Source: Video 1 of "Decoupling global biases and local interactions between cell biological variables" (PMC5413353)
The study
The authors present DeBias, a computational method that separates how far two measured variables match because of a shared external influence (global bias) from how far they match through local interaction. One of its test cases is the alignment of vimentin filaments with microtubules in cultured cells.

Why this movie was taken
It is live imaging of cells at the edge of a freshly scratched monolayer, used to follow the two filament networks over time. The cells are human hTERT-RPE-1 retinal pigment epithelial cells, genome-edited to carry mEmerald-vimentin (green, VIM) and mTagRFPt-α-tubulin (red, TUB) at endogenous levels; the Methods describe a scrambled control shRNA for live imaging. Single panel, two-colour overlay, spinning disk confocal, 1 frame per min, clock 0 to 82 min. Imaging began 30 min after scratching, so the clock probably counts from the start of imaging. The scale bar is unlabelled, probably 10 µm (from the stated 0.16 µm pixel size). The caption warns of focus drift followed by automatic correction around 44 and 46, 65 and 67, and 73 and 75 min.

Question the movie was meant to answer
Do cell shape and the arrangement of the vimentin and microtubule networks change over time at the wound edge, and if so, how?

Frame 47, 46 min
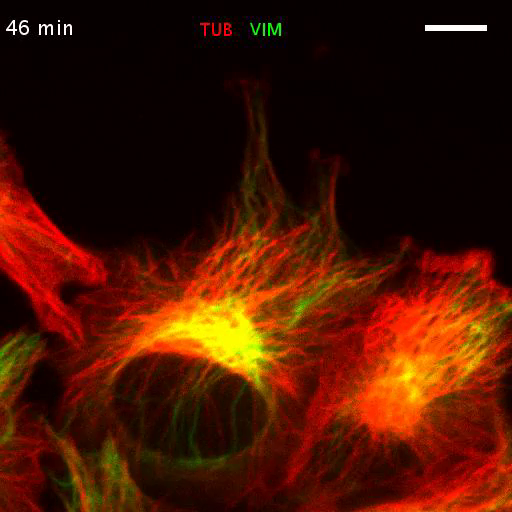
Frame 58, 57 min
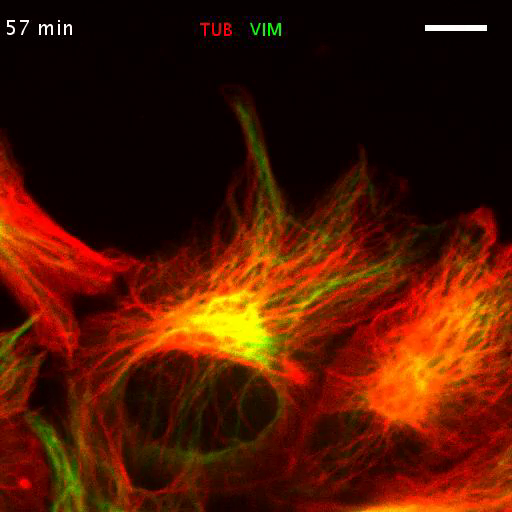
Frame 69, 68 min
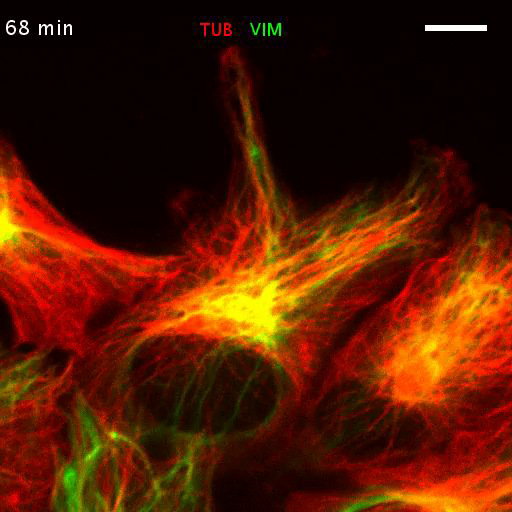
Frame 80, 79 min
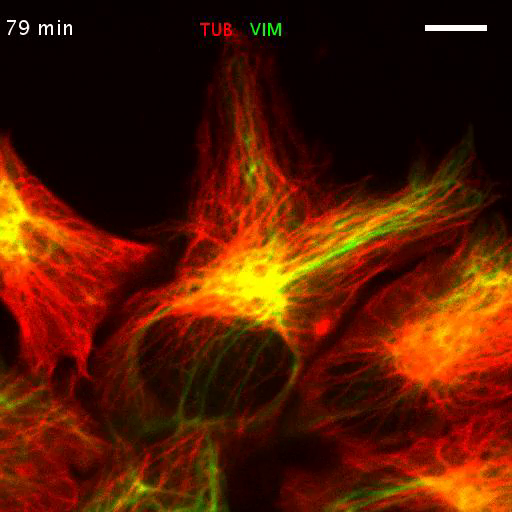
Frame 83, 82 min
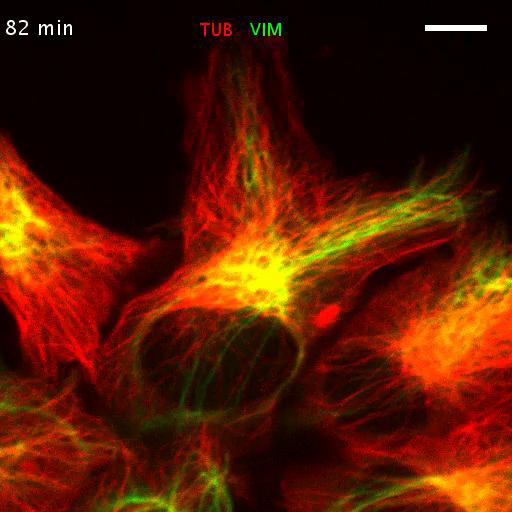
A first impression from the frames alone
A vimentin knot forms at the stalled tip, then moves rearward slowly and unevenly while the tip re-extends. Seen: vimentin condenses just behind the tip at 60 min. The knot is further back by 63-65 min, moves little at about 67-72 min, and slides again by 77-82 min while the protrusion widens. The tip advances from about 62 min. The total rearward shift is about 7 µm in 22 min (notes, assuming a 10 µm bar), or roughly 0.3 µm/min. Known from other work: individual motor runs are much faster, whereas actin flow in lamellae is slow. Inference: coupling to actomyosin flow or strand contraction fits better than processive minus-end transport. Release of a vimentin plug from the tip could also help restart extension, but the order is seen only once.

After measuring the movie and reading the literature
Vimentin knots slide backwards while cell tip advances
In one protrusion of one cell at a wound edge, the outer end of a vimentin strand pulled back, bunched into a bright knot and slid slowly and unevenly towards the cell body while the tip grew on past it; a second knot followed, and by the end the strands were bent into hairpins, with the driving force untested.

What cannot be tested here comes first: actin was not imaged, nothing was inhibited and no photomarks were made. The cause of the movement is therefore inferred, and everything below rests on two knots in one protrusion of one cell.

Vimentin is a flexible filament filling the core of protrusions. The first reader saw it gather into a knot behind a stalled tip and slip backwards while the tip grew again. The pixels bear this out. The knot appears at 60 min, when peak vimentin signal nearly doubles in a minute. It moves 7.3 µm towards the cell body in 22 min: fast (0.69 µm/min), almost halted (0.16), then fast (0.52). Background speckles stay still. The microtubule tip stands still until about 61 min and then advances.

Three things were added. The strand's outer end was already receding about 10 min before the knot was visible. A second strand grew past the first knot, withdrew and condensed at 71 min, moving back at 0.27 µm/min. By 81-82 min the vimentin was bent into hairpins. The other protrusion had no persistent knot.

What drives it is mixed. For slow flow: before the knot, vimentin and tubulin both drift inward (0.33 and 0.26 µm/min, resampled by frame), and tip-side tubulin moves rearward in frames 61-65 (0.38, three frame pairs). Against: once the knot exists, microtubules beside it do not clearly move (0.01 and 0.08 µm/min) while vimentin beside it does (0.39 and 0.34). So the knot does not simply ride a flow of both networks. In frames 61-65 tip-side vimentin moves at 0.57 and cell-side at about zero, so material piles up at the knot; later windows do not show this clearly. Strand recoil, selective actin coupling or loaded dynein pulling all remain open. Slow speed alone does not exclude motors, especially at one frame per minute.

The idea that losing the vimentin lets the tip restart is weak. The knot forms 2 min before restart, but retreat had begun about 10 min earlier, and the second withdrawal took place with the tip already advanced.

The source paper uses this cell only for alignment indices (Figure 3; its supplement; text). Inward transport of vimentin by contractile actin is published (as stated in PMC5358333), so this is a new case of a known kind. The withdraw-and-fold sequence was not described in the passages I could read, but key papers were closed to me.

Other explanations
1. Dynein pulling on a partly held strand (about 30%, raised after). For: vimentin moves rearward beside microtubules that on average do not; motors move vimentin both ways (review); slow net speed does not exclude a loaded motor, since a forced motor tug-of-war gives slow clustering. Against: both networks drifted inward before the knot; no fast runs, though 1-min sampling would miss short ones. Not tested by any drug.

2. Assembly and disassembly front with no sliding (about 10%). For: no photomarks; rise in summed green. Against: knot shape persists (correlation mostly 0.9 or higher); strands bend into loops.

3. Focus, height change or fold of the protrusion (under 10% for the whole event; plausible for part of the frame-61 jump). For: red rises locally at frame 61. Against: steady sharpness, persistence, a second knot.

4. Stage drift (about 1%): static speckles.

5. Separate claim, release of the vimentin restarts the tip (about 10%). In 1 event the knot forms at 60 min, 2 min before restart. Against: retreat began about 10 min earlier during the stall, and in the second event the tip was already advanced. So 1 of 2 events has the order, and only if timed from the knot.

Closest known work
Nearest opened: PMC5358333. It states, citing Jiu et al. 2015, that transverse arcs and ventral stress fibres bind vimentin via plectin and that their retrograde flow carries vimentin from the leading edge to the perinuclear region. Same: slow inward vimentin movement. Left as possibly new: a discrete knot at a withdrawing strand end, its folding into hairpins, a second round, and advance of microtubules past it.

Also opened:
- PMC12237251: cites Leduc and Etienne-Manneville 2017 for actin-driven retrograde flow of vimentin; own data are forced motor clustering.
- PMC9389290: review, inward push by actin flow, outward extension along microtubules.
- PMC12989643: review, motor-driven movement both ways.
- PMC6590062: vimentin 'knots' in RPE1, but perinuclear during re-spreading.
- PMC6755999: vimentin breaks into squiggles at lamellipodia; here it compacts and folds.
- PMC11137025: buckled vimentin near the nucleus.

Passages were read, not whole papers. Not openable: PMC5461013, PMC5441818, PMC2132817. Jiu 2015 and Gan 2016 were not available, and Yoon 1998 (PMC2132819) was not tried. Prior description of such knots cannot be excluded.

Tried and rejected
- Conserved mass: loss at the tip side (about 10k to 6.5k) does not account for the gain at the knot, and the display clips dim signal; inconclusive and partly against pure compaction.
- Riding a uniform flow with the microtubules: not supported once the knot exists.
- 'Protrusion 2 has no drift' was too strong: -0.02 in a check (towards the cell centre), but 0.09 (CI 0.06-0.13) in a check measured along protrusion 1's axis; lower than protrusion 1 either way.
- Patch-level intervals in a check are too narrow; repeated by frame in a check.
- Tip-side vimentin in frames 65-75 and 77-83 is not clearly rearward (0.21, CI -0.19 to 0.57; 0.22, CI -0.08 to 0.49), so convergence on the knot is shown for 61-65 only. In that window tip-side tubulin also moves rearward (0.38, CI 0.13-0.76, 3 frame pairs), which favours shared flow there.
- Tip tracking at threshold 45 erratic, redone at 15. Threshold strand ends too noisy alone. Tubulin tracking at the knot core contaminated by green and not used.
- Ten literature searches found no knot of this kind.

